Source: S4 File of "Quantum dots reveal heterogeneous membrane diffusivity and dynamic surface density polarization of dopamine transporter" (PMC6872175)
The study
The authors tag single dopamine transporter (DAT) proteins on the surface of living cultured cells with quantum dots (Qdots) and track how they move in the plasma membrane of several cell types.

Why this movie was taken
It shows wildtype DAT along a neurite of live N2A cells that also express free GFP (not fused to DAT) to outline cell shape. Surface DAT is labelled through a biotinylated cocaine-analog ligand (IDT444) that binds streptavidin-coated Qdots emitting at 605 nm. The colours are not explained in the caption; presumably grey is GFP and yellow spots are Qdots. Some isolated Qdots are stuck to the coverslip and serve as fixed references. Single panel, spinning disk confocal, focused near the membrane/coverslip interface. The caption gives 10 Hz for 1 min (600 frames, although only about 300 appear distinct); the main text numbers the N2A videos in a different order. Scale bar 10 µm.

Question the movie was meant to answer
Where are the Qdot-tagged transporters relative to the cell outline, and how do they move over one minute?

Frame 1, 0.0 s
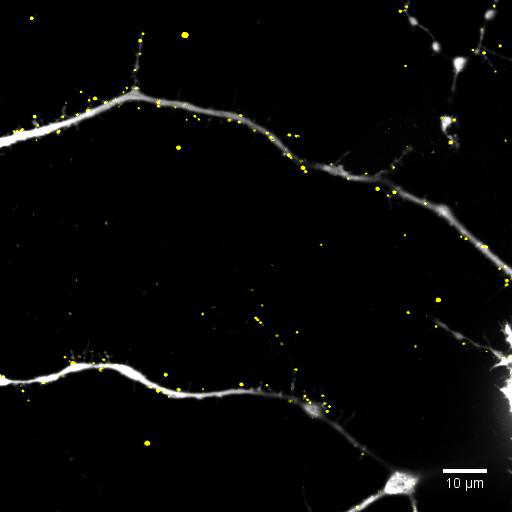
Two long neurites of N2A neuroblastoma cells cross the field, with finer, beaded processes nearby, all filled by free GFP, which marks cytoplasmic volume rather than membrane. DAT is a twelve-helix membrane protein that uses the inward sodium gradient, together with chloride, to pull released dopamine back into the cell. Because it works only at the surface, where it sits and how freely it diffuses should influence where dopamine can be cleared. The cocaine-analog ligand binds DAT from outside, and its biotin holds a Qdot that cannot cross the membrane, so each cell-associated spot should report a surface transporter, though only a sampled fraction of them. The movie will test whether these transporters wander, stay confined or remain fixed.

At this moment, tagged DAT is scattered unevenly: many Qdots lie along neurite margins, around swellings and on slender side protrusions, including a row along the thin process rising from the upper neurite's bend. Spots just beyond the GFP outline probably ride filopodia too thin to hold much GFP, but some could be stuck to glass, as the isolated ones far from any cell likely are. Focus near the coverslip may also under-sample upper membrane. One frame cannot reveal mobility; the fixed Qdots will help separate diffusion from stage drift.

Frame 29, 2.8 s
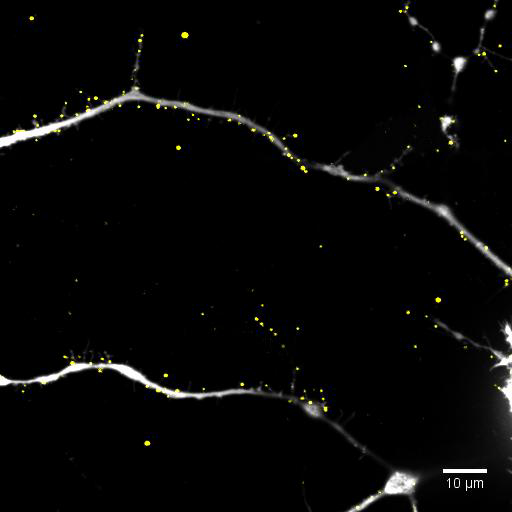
Some tagged DAT is already moving along the cell surface while other DAT stays nearly in place, which fits lateral diffusion in a membrane with local restraint. The coverslip-bound Qdots hold position, so stage drift does not explain the shifts. The GFP outline cannot rule out neurite movement, because it is one still picture laid under every frame, although many neurite-bound Qdots also stay put. Beside the upper neurite's descending stretch, Qdots just outside the GFP outline respace along a short line. Above the lower neurite, a detached chain of Qdots also respaces while largely keeping its alignment. Both patterns suggest transporters diffusing along filopodia too thin to show GFP, strengthening that earlier guess, although flexing of the filopodia could add to the motion.

Several Qdots in small groups below the upper neurite barely shift, perhaps because DAT there is tethered or confined, or because the Qdots are stuck to glass. Brief disappearances need not mean internalisation, since Qdots blink and DAT can leave the focal plane. Blinking also makes identities uncertain within crowded groups.

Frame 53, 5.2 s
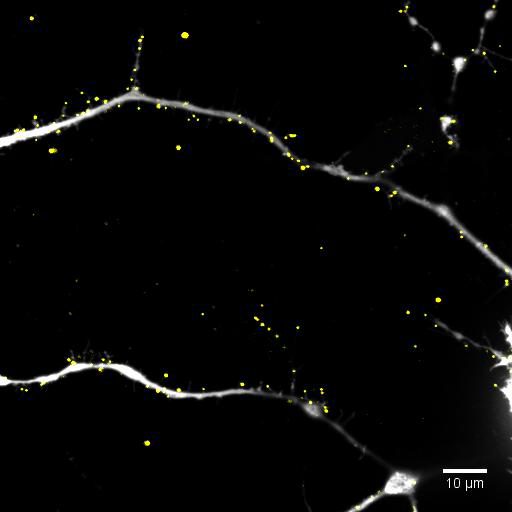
DAT keeps redistributing over short distances along the cell surface, with no net flow toward either end of a neurite. The detached chain above the lower neurite is the most informative: two neighbouring Qdots in its middle move apart, from about 1.4 to 2.5 µm, while the Qdots at the upper end hold their place. A flexing filopodium would tend to shift neighbours together, so opposite movements favour independent diffusion along a very thin membrane tube, though blinking could still have swapped identities. The small group below the upper neurite again only jitters, consistent with confinement or adhesion to glass.

A bright Qdot signal appears by 4.0 s just below the upper neurite's left part, where there is no GFP, then shifts, nearly vanishes at 4.8 s and returns smeared. It is probably a loosely attached Qdot aggregate moving in and out of focus, rather than DAT newly delivered to the surface. The established reference Qdots stay put, so these shifts are not drift.

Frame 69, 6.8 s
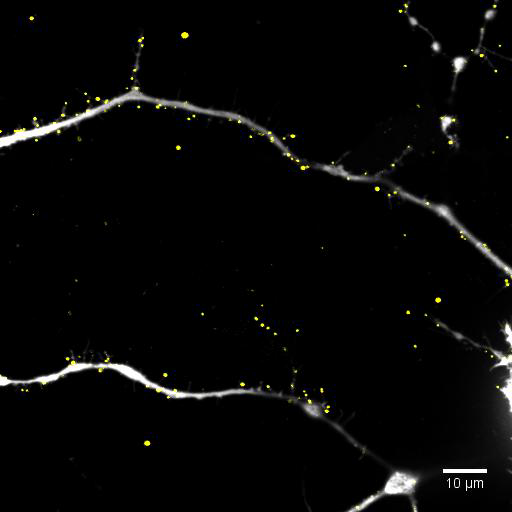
Tagged DAT keeps shuffling locally, and the slow spread fits diffusion with restraint rather than directed transport along the neurites. In the detached chain above the lower neurite, the upper Qdots again hold still. The middle gap that had widened narrows only slightly, to about 2.1 µm, as would be expected if these transporters wander back and forth on a thin membrane tube. Along the thin process at the upper neurite's bend, Qdots respace slightly but stay lined up along it, so its narrow membrane may be limiting motion mainly to one dimension.

In the small group below the upper neurite, two Qdots barely move, while a third fades intermittently and is gone at the end, more likely blinking than removal of DAT.

The bright aggregate is gone by 5.5 s, and a dim, blurred spot appears about 6 µm away by 6.3 s. If they are the same object, it is drifting loosely in the medium, which supports excluding it from DAT motion.

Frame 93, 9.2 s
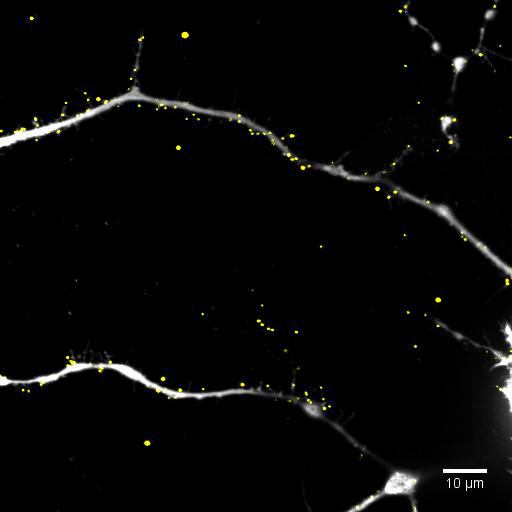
Tagged DAT goes on moving over short distances, most clearly on what are probably thin filopodia. Just below the upper neurite's descending stretch, Qdots that were loosely grouped at 6.8 s spread by 8.8 s into a row running from outside the GFP outline back toward the neurite. The row probably traces a filopodium, with transporters diffusing along it and perhaps exchanging with the neurite membrane, although blinking prevents tracking each one.

Beside the lower neurite, left of its mid-portion, a bright Qdot that had held an outlying position since the start moves about 1 µm toward the margin between 7.5 and 8.4 s, then holds, a pause-and-step that temporary restraint would produce.

In the detached chain, both ends move inward by about 1 µm while a middle Qdot stays put, shortening the chain from about 5.6 to 3.7 µm. The upper end is therefore not permanently anchored. Opposing movements again favour independent diffusion, although bending out of focus could contribute.

The missing third Qdot below the upper neurite is back by 8.0 s, supporting blinking over internalisation. The probable aggregate flares at 8.0 s and is gone by 8.4 s, as expected if it is loosely attached.

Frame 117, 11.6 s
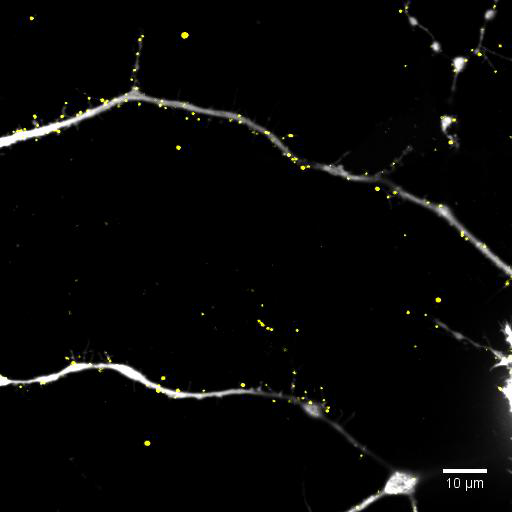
Tagged DAT continues local wandering, with the upper neurite now giving the clearest motion. Just left of its bend, a bright Qdot holds nearly still until about 10.0 s, then shifts roughly 1 µm along the neurite margin toward the bend, ending beside a neighbour that stays put. Such pause-and-step behaviour would fit a transporter diffusing between patches of local restraint, although a single step cannot show that. On the process rising from the bend, a Qdot that had gone dark at about 8.7 s reappears near its old place by 10 s, then slides more than 1 µm toward the base by 11.6 s while signals at the tip stay. Its intermediate positions favour diffusion along the narrow process.

The row beneath the descending stretch persists to about 10.8 s, then its outer Qdots dim, leaving a brighter signal at the neurite. That could be inward diffusion, but blinking is equally plausible, since an isolated Qdot away from any cell also vanishes.

The detached chain barely changes after its earlier shortening, and the small group below the upper neurite still only jitters, so mobility differs between sites and over time.

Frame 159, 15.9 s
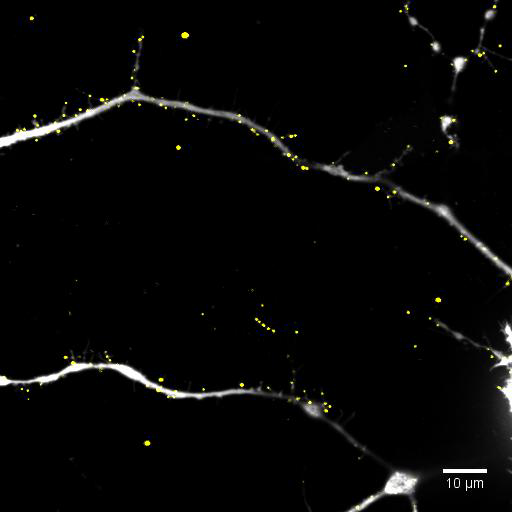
Tagged DAT spreads out again where it had bunched, as reversible wandering within a narrow membrane predicts. The detached chain above the lower neurite, which had shortened by 9.2 s, lengthens from about 3.3 to 4.7 µm: both ends move outward by about half a micrometre or more, and its crowded Qdots resolve into five evenly spaced ones along the same line. Contraction followed by re-expansion argues against steady transport. A probable filopodium straightening or returning to focus could contribute, however. Farther down the same line, a dimmer Qdot has slid about 3 µm since the start toward the tip of the thin GFP-filled process that rises from the lower neurite, so the chain probably lies on an unseen extension of that process.

Beside the upper neurite's descending stretch, one bright, compact signal separates from about 13.7 s into Qdots lined up away from the neurite. It was therefore probably several transporters close together, now drifting apart along another thin protrusion; a dark Qdot switching back on could add to this.

The group below the upper neurite stays in place, again losing one member, while an isolated Qdot off the cells also fades, so disappearance still points to blinking rather than internalisation.

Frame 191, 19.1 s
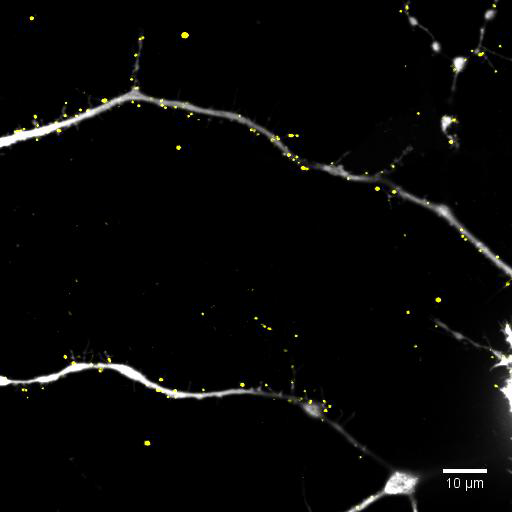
Tagged DAT still wanders locally with no net flow along the neurites, consistent with diffusion in narrow stretches of membrane. The detached chain above the lower neurite looks shorter, about 3.9 µm, but mostly because its lowest Qdot is dark from about 17.6 s, not because that end moved in. The remaining Qdots do respace: the upper end nearly holds, while the signal next to it joins its lower neighbour or blinks off by about 17.2 s, leaving a gap of roughly 2.5 µm. A separate Qdot nearby shifts almost 1 µm toward the lower neurite, perhaps along another unseen branch of the thin process rising there.

On the process at the upper neurite's bend, a middle Qdot ends about 1 µm closer to the base, again along the process axis, although an identity swap is possible.

The Qdot at the tip of a side branch farther along the upper neurite stays put until about 18.6 s, then is lost from view without visibly travelling inward, more likely through blinking or defocus than internalisation.

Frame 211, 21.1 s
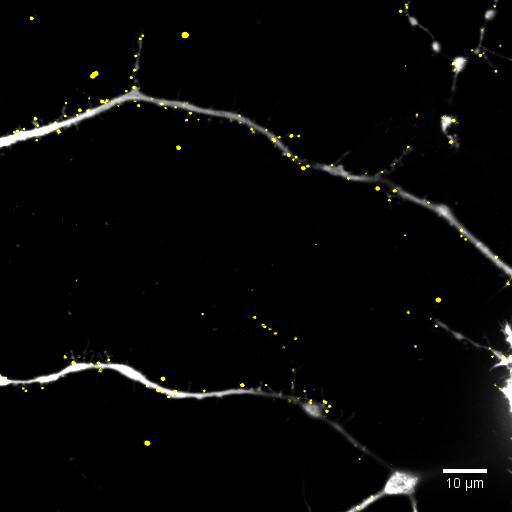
Tagged DAT keeps wandering locally and reversibly, with no net flow along the neurites. In the detached chain above the lower neurite, the visible row again lengthens, from about 3.9 to 6.0 µm. Its two middle Qdots stay nearly still while the upper end shifts slightly outward. The lowest Qdot comes back from its dark spell at 19.2 s near its old place, then moves almost 1 µm outward along the line by 21.1 s. Blinking therefore explains part of the lengthening and diffusion along the probable filopodium the rest.

Left of the upper neurite's bend, one bright signal separates into two about 1 µm apart, so transporters that looked joined were probably only passing close together. Just right of the bend, one Qdot of a trio appears about 1 µm from its former neighbour by 20.1 s, then stays there, as a step between restrained positions would look.

The Qdot lost from the side-branch tip is back in place by about 19.4 s, supporting blinking or defocus over internalisation. A large bright signal appearing off the cell near 21 s is probably a drifting Qdot aggregate, not newly delivered DAT.

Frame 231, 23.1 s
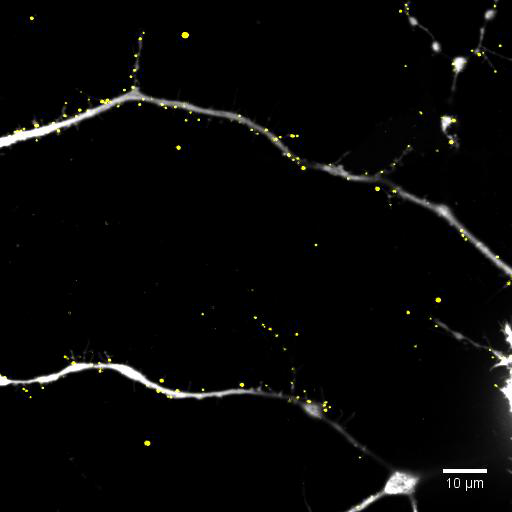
Tagged DAT keeps exploring short stretches of membrane, and a side protrusion on the left part of the upper neurite now shows probable exchange with the neurite surface. A Qdot there holds its place until about 21.8 s, then moves roughly 1.4 µm inward to the neurite margin by 23.1 s. Its intermediate positions favour lateral diffusion, although a dimmer Qdot already at the base makes an identity swap possible. Beneath the descending stretch, a dim Qdot ends about 1 µm farther from the neurite, so movement is not consistently inward.

The detached chain above the lower neurite keeps nearly the same spacing, while the separate Qdot beside it shifts almost 1 µm away from that neurite, reversing its earlier direction. The trio right of the bend also stays put, as temporary restraint would predict.

The large off-cell signal shifts about 1.5 µm by 21.4 s and is gone by 21.8 s, supporting a loose aggregate. Isolated Qdots away from the neurites brighten in place, consistent with blinking.

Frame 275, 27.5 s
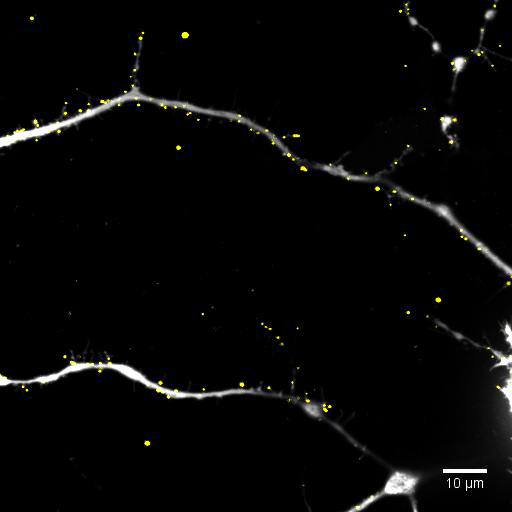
Tagged DAT now bunches at several sites along the upper neurite, as random wandering within small membrane territories would occasionally produce. In the small group below this neurite, which had mostly jittered, one Qdot shifts about 1.4 µm toward the margin by 26.8 s and stays there. It passes a possible intermediate position at 26.0 s, although blinking neighbours could mimic the move. This weakens the idea that the whole group is stuck to glass and fits transporters held only temporarily.

On the probable filopodium beside the descending stretch, the two outer Qdots close up while an inner one ends nearly 1 µm farther out. Just below, one of a cluster is lost as its brighter neighbour becomes double, which probably means approach but could be blinking. In the detached chain, the upper-end Qdot drops out intermittently, so its apparent shortening need not be motion.

The large signal seen briefly beside the process at the bend at 26.0 s is probably a passing aggregate.

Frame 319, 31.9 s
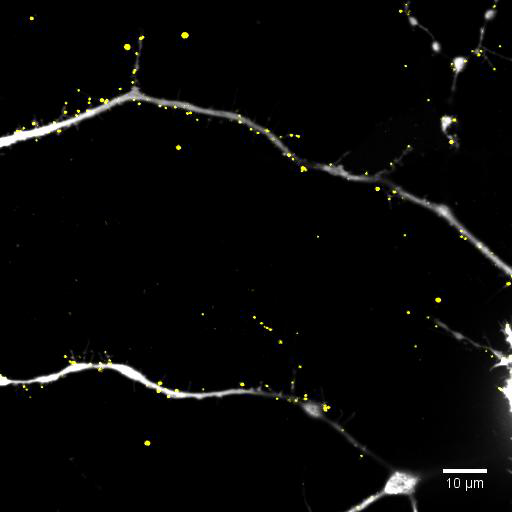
Tagged DAT that had bunched along the upper neurite now spreads out again, so the crowding was probably a passing overlap of wandering transporters rather than stable clustering. On the probable filopodium beside the descending stretch, the joined outer signal separates by 28.2 s into two Qdots, ending about 1.6 µm apart. Left of the bend, another merged signal opens into a pair. Close to the bend, one Qdot shifts about 1.3 µm outward from the neurite margin by 29.0 s and stays there, perhaps on a short protrusion.

In the detached chain above the lower neurite, the upper Qdot is back by 28.2 s and then holds still, so the longer row partly reflects recovery from blinking. At its lower end the opposite of spreading occurs: two Qdots nearly 2 µm apart close up and overlap as one brighter signal from about 30 s, an encounter on the same thin tube.

The large signal near the rising process jumps about 6 µm between 29.0 and 29.7 s, fades, then reappears. Crossing cell-free space that quickly fits a loose aggregate, not membrane-bound DAT.

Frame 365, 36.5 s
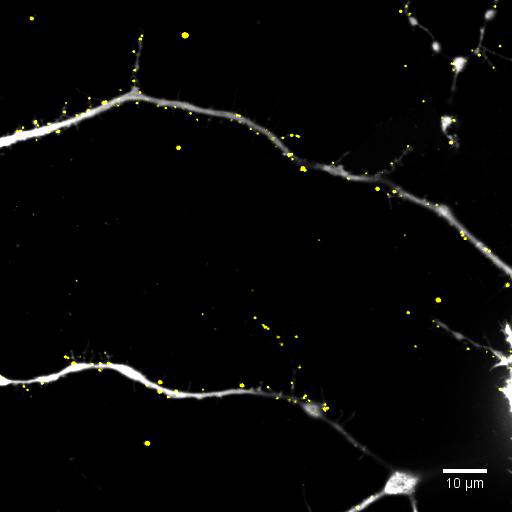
Tagged DAT keeps diffusing locally, and the detached chain above the lower neurite now shows two encounters on one line. At its lower end, the single bright signal splits from about 32.6 s into two Qdots that end about 1.7 µm apart, so it had been two overlapping transporters. Higher up, the second Qdot moves about 1 µm to close up with its neighbour while the upper Qdot stays put. No Qdot crosses the gap between these two groups. Separation in one place and approach in another, beside a nearly still upper end, argue against simple flexing of the tube.

Left of the upper neurite's bend, the opened pair merges again by 35.7 s, supporting passing encounters over stable clustering. Nearby, an outlying Qdot fades on a spot where the GFP outline has a faint protrusion, supporting the view that such outlying transporters ride filopodia; its loss could be blinking.

The large signal beside the rising process vanishes by 33.4 s, again like a loose aggregate.

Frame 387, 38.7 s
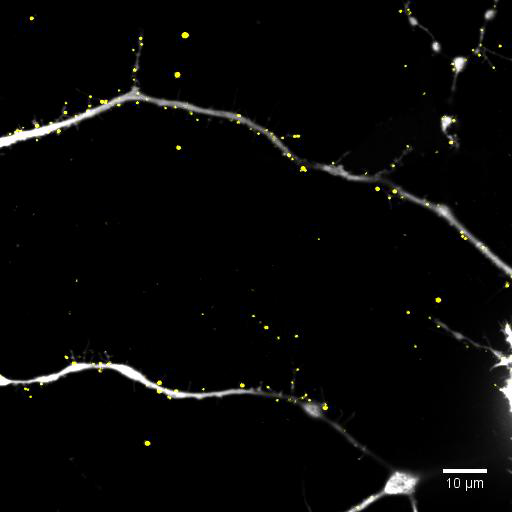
Tagged DAT keeps diffusing in small territories, and one transporter now moves along a protrusion that contains GFP. On the left part of the upper neurite, a Qdot sits toward the tip of a short protrusion until about 37.7 s, then slides roughly 1 µm to the neurite margin by 38.3 s, where it merges with a Qdot already there. It passes through intermediate positions, which favours lateral diffusion over blinking. Whether the protrusion itself moved cannot be told, since the GFP outline is a single still picture, but the Qdot at the tip of the neighbouring protrusion keeps its place.

Left of the bend, the merged signal separates again from about 38.0 s, another reversible encounter. Beside the descending stretch, the two outer Qdots instead close up, from about 1.4 to 0.7 µm.

In the detached chain, the crowded middle signals become nearly one and the lowest Qdot disappears from about 37.4 s; overlap and blinking explain this as well as movement does. The large off-cell signal appearing at 38.7 s is probably another loose aggregate.

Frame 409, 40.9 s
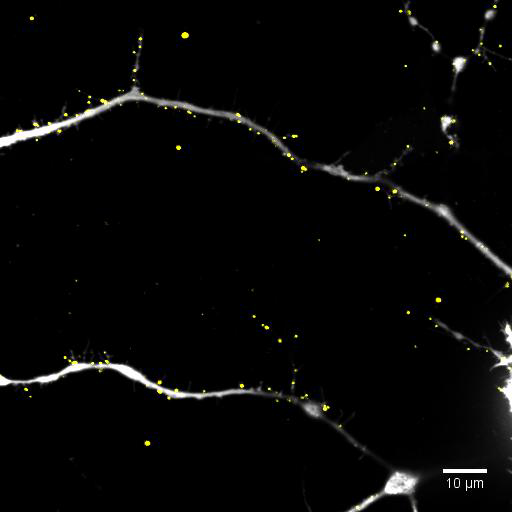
Tagged DAT keeps wandering in small territories, and more of it proves to sit on filopodia. Left of the upper neurite's bend, a Qdot lies by 40.9 s at the far end of a faint filopodium in the GFP outline. That Qdot could have diffused there or recovered from blinking, but its place on a visible protrusion supports outlying transporters riding filopodia. On a neighbouring protrusion, the tip signal drops out at 40.2 s, returns and is lost again, which is blinking rather than travel.

Right of the bend, the outer Qdot of the trio, still until about 39.5 s, moves roughly 1 µm closer to the neurite by 40.9 s, through intermediate positions, so lateral diffusion explains it better than an identity swap. In the detached chain, the crowded middle signals resolve into two and the lower signal shifts almost 1 µm farther out by 40.5 s and brightens, perhaps overlapping a Qdot that has switched back on, while the upper end stays put.

The large off-cell signal moves about 4 µm by 39.1 s and then vanishes, as a loose aggregate would.

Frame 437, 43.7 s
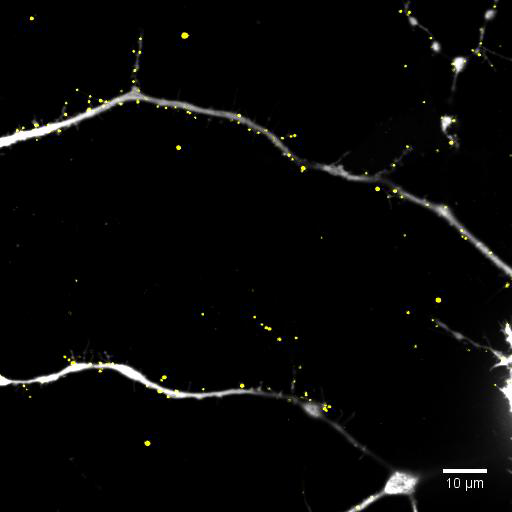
Tagged DAT on the lower neurite now gives a clear case of movement away from the shaft. Just left of its mid-portion, a bright Qdot beside the margin stays put until about 41.8 s, then moves outward in small steps, ending about 1.5 µm away. It retraces the line along which it came in near 8 s and returns close to the outlying place it held at the start. Nearby coverslip-bound Qdots do not move, so lateral diffusion back and forth along a filopodium too thin to show GFP is the likeliest reading, although a bending protrusion could carry it.

In the detached chain, the upper Qdot holds still while the crowded middle signals resolve into three, probably by separation or recovery from blinking. The lower Qdot dims from 41.4 s and is bright again at 43.7 s near its old place, which is better explained by blinking or defocus than travel. On the upper neurite, the tip signal on a GFP-filled protrusion returns, also pointing to blinking. Beside the descending stretch, the joined outer signals separate to about 0.8 µm, another reversible encounter.

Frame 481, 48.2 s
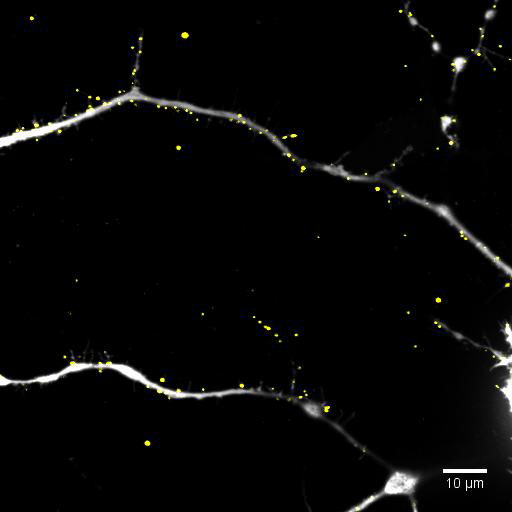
Tagged DAT keeps reversing direction, most quickly on a faint side branch of the thin process above the lower neurite. A Qdot there reaches its outermost place by about 44.9 s and lies nearly 2 µm back toward the process by 46.4 s before turning outward again. The Qdot that had moved away from the lower neurite also goes back about 1 µm toward the margin, mostly after 46.0 s. Out-and-back movement on thin protrusions fits diffusion better than steady transport, though bending remains possible.

In the detached chain, the upper end stays fixed while the lower signal becomes two Qdots nearly 2 µm apart on the same line, either two transporters separating or a dark Qdot switching on. The separate Qdot beside it shifts about 0.8 µm away from the lower neurite. Left of the upper neurite's bend, one Qdot steps outward by 44.4 s, then mostly holds. Beside the descending stretch, the two outer signals merge again by 47.5 s.

One isolated Qdot between the neurites shifts about 0.8 µm while its coverslip-bound neighbours do not, so not every off-cell spot is a fixed reference; it may be loosely attached or on unseen membrane. The large signal flaring near 45 s and gone by 46.7 s is probably another aggregate.

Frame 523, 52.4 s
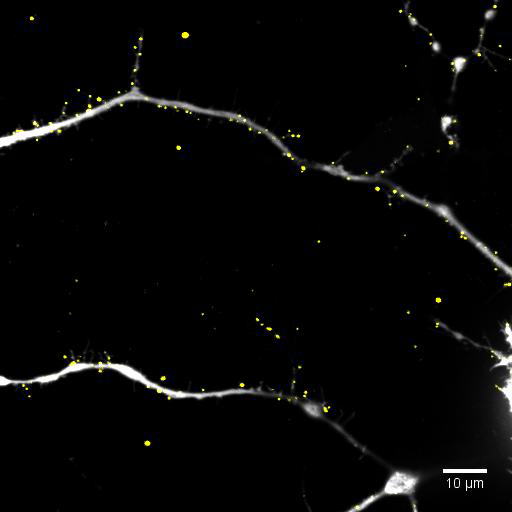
Tagged DAT keeps stepping back and forth within short stretches of membrane. Beneath the right part of the upper neurite, the outermost Qdot of the small group shifts about 0.8 µm outward by 49.6 s and stays there. Faint GFP lies between it and the neurite, so the transporter probably slid along a filopodium. Beside the descending stretch, the merged outer signal resolves into a row of Qdots, so that encounter was again temporary. At the fine process entering from the right, a Qdot beyond its tip has moved inward since about 47 s and now sits beside a stationary one.

In the detached chain, the upper end no longer looks fixed: the row shortens from about 8 to 6 µm, although the topmost signal drops out and reappears near its old place at 51.0 s, so blinking contributes. The separate Qdot beside it moves another 1.3 µm from the lower neurite.

The isolated Qdot between the neurites wanders about 1.7 µm by 50.3 s, then partly returns while its neighbour stays fixed, which suggests a loose tether or unseen membrane. The side-branch tip signal returns without visible travel, consistent with blinking.

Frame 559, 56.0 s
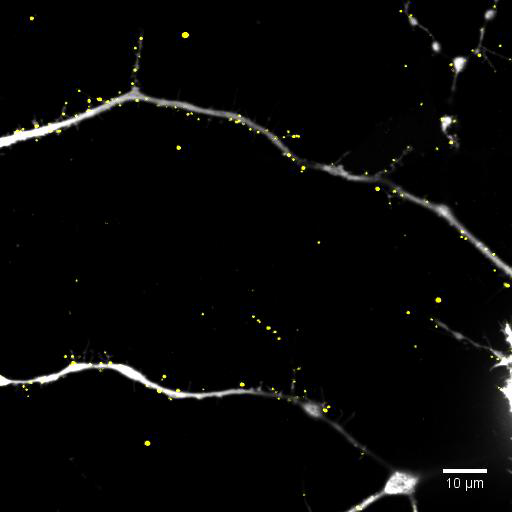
Tagged DAT continues to spread locally, and the clearest motion is now at the end of the fine process entering from the right, between the two long neurites. Two Qdots sat almost together near its tip. One then advances outward in small successive steps, mostly after 53.6 s, ending about 2 µm from its stationary neighbour and just beyond visible GFP. It is going back over ground it occupied earlier, so the transporter is probably diffusing on a filopodial extension too thin to show GFP, although bending of an unseen extension cannot be excluded.

In the detached chain, the row lengthens again, from about 6 to nearly 8 µm. The upper Qdots shift outward by about 1 µm while the bright middle one holds its place, so the preceding contraction was reversible. An added signal in the lower half could be a separating neighbour or a Qdot switching on.

On the upper neurite's side branch, a mid-branch signal appears by 53.0 s and then stays in place, suggesting blinking or refocusing rather than travel. Beneath this part of the neurite, the outermost Qdot of the small group comes about 0.9 µm inward by 53.9 s and is back outward by the end, again reversible.

